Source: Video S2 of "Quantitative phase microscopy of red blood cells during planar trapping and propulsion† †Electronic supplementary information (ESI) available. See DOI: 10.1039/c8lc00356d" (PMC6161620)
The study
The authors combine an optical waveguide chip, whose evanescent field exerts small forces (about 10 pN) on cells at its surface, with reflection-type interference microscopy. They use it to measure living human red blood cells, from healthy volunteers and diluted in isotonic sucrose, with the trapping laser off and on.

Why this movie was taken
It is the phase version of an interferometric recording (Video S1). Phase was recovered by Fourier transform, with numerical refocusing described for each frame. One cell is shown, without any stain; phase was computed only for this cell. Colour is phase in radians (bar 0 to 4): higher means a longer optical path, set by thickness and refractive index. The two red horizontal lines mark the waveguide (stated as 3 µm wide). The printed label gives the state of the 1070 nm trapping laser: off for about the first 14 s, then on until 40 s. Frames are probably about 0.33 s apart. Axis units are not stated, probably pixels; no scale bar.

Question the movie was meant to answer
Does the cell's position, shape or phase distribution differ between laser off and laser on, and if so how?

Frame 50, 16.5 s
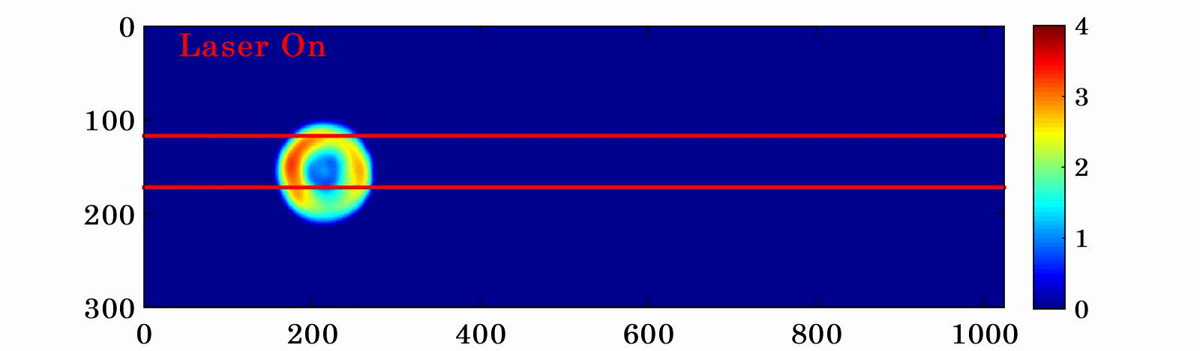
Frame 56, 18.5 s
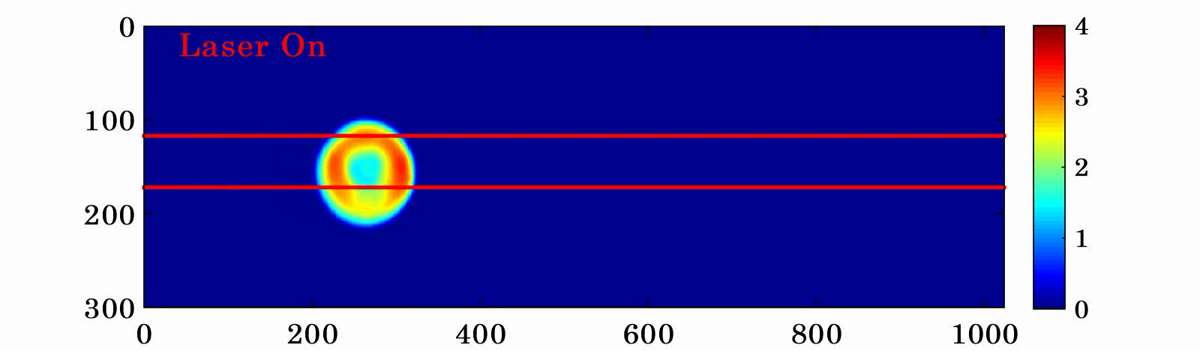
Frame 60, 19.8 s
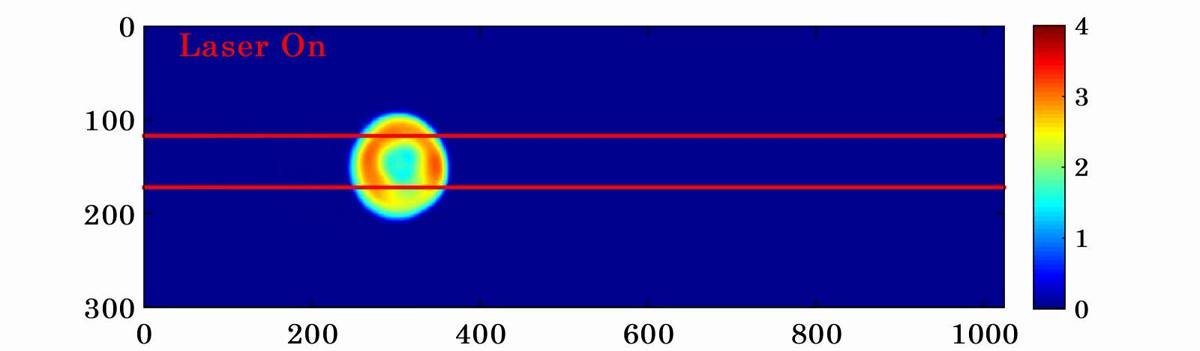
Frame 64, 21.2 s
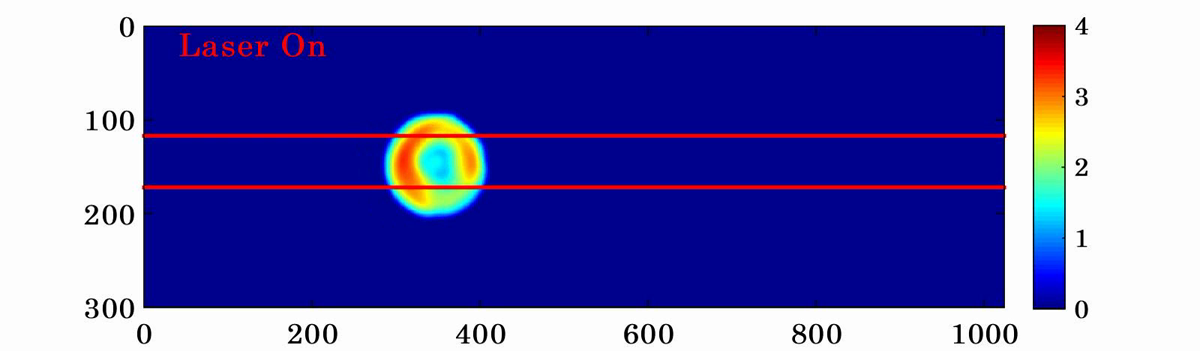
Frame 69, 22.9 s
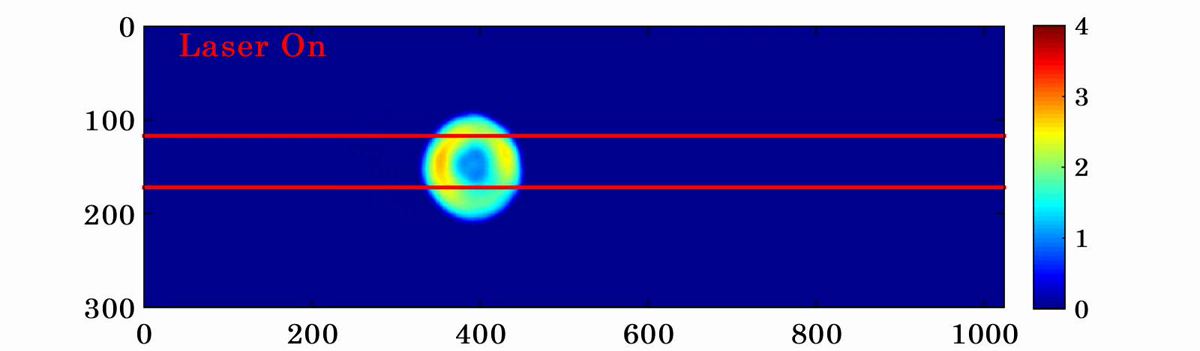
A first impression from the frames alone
The thick side of the disc swings repeatedly between front and rear. Frames: rear-heavy until about 17 s, front-heavy at 18.5 s, rear-heavy at 21.2 s, slightly front-heavy at 24.9 s, rear-heavy at 28.2 s, front-heavy from 31.6 to 36 s, strongly rear-heavy at 37.3 s. Opposite rims change in opposite directions in several swings, so an offset cannot explain them, and the notes report the reversals at fixed focus. The background describes no such motion. Inference: pitching under unequal push and drag, haemoglobin flow under a compliant or tank-treading membrane, or in-plane rotation of a lopsided cell.

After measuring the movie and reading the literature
Red cell's front-rear reversals are not robust
A red blood cell pushed along a light-guiding chip seems to move its thick side between rear and front, but rebuilding the images from the raw recording gives a cell that stays rear-heavy or even, with smaller rear-heavy spells of undecided cause.

The first reader saw the thick side of a propelled red cell swing repeatedly between front and rear. The tests that would settle this, a second cell, a rigid bead or a fixed cell over the same track, cannot be run: the paper offers two movies of one cell. I measured rim imbalance in the published phase movie and rebuilt phase independently from the raw interferogram.

The reversals did not hold. The published movie is front-heavy in 14 of 67 laser-on frames and exceeds 0.05 rad in only 6, with a peak of 0.13. In the rebuilt data 0 of 67 exceed 0.05, and dividing out background measured without the cell does not bring them back. The front-heavy stretch at 31-34 s lies inside a surge that more than doubles summed phase in the published movie but is absent from the raw-data reconstruction and from the paper's own plot. Nor do opposite rims usually oppose each other: they did in 4 of 7 published segments and 2 of 8 rebuilt ones, one near-flat segment aside. Focus was not fixed.

What is seen in both versions is a cell strongly rear-heavy before the laser comes on, nearly even afterwards, and more rear-heavy again near 21 and 28 s, with a weaker, brief dip at 37 s. The cause is undecided. Background recorded before the cell arrives follows the imbalance (r=0.75) and its removal cuts the spread by a third. Background recorded after it passes does neither, the two backgrounds are unrelated (r=0.02) and differ by 0.11 rad, and the 21 and 28 s dips survive correction. So the dips exceed that uncertainty only modestly, and I cannot assign them to optics or to the cell. The authors' stated error, about 0.31 rad peak to valley, is also comparable.

The proposed mechanisms are untested. Tilt of a symmetric disc would not make one rim optically thicker (inference). Rotation in the plane would turn the imbalance, whereas it mainly shrinks. Tank-treading and haemoglobin flow lack a marker or period.

The paper describes no front-rear asymmetry; the data figures I opened, 2 to 7, pool the rim or show whole maps, and Fig. S8 shows another uneven cell already with the laser off. Coherence fringes are a recognised limit of laser phase imaging. The swing as titled is therefore best treated as an artefact; a non-reversing change in this one cell remains possible.

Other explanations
Pitching of the disc, about 5%: tilting a centrosymmetric disc leaves its projected phase centrosymmetric, so it needs an already lopsided cell or defocus (optical inference, no tilt measured).
In-plane rotation, about 3%: amplitude falls from 0.7-0.98 to about 0.1-0.4 while direction mostly stays at about 120-170 deg, leaving it only when the imbalance is small.
Haemoglobin flow or tank-treading, about 5%: untested; no membrane marker and no clear period. In viscous flow, tank-treading begins above about 0.1-0.2 Pa.
Other slow shape change of a lopsided soft cell, about 32%: the 21 and 28 s dips survive background correction. Together with the three above this makes the 45% for a real cell change.
Defocus alone: dips remain with z shifted by 0.7 or fixed at -4 or -9; not the sole cause.
Mis-centring: dips remain after recentring.
Uniform offset: cannot create an imbalance.

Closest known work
Nearest is PMC6161620 (source, opened): same cell, whole-rim fall and centre rise, and the phase-error sources. Left over: the front-rear measurement itself, in one cell.
PMC11035680 (passages opened): laser coherence causes speckle and spurious fringes in quantitative phase microscopy; same artefact class, no propulsion.
PMC8767062 (passages opened): red cells flip-flop, roll and tank-tread in shear flow; brightfield, viscous medium, no optical propulsion.
PMC9867239 (abstract only): computed optical-tweezer trapping of biconcave cells.
A search for red cells on waveguides gave only the source paper as a direct match.

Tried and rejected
My first draft blamed the background for most of the swings. Dividing the background out directly did not support that: it works with the before-arrival background, fails with the after-passage one, and the 21 and 28 s dips remain, so that claim was lowered. Speed as driver: r=-0.29. S2 phase inflation as frame-by-frame predictor of the S2-rebuilt difference: r=-0.03. Neighbouring cells as focus controls: estimates erratic or at the search limit. A local ring-plane correction did not remove the dips. Circular-shift nulls were replaced by phase-randomised nulls. First full-frame reconstruction returned nothing.

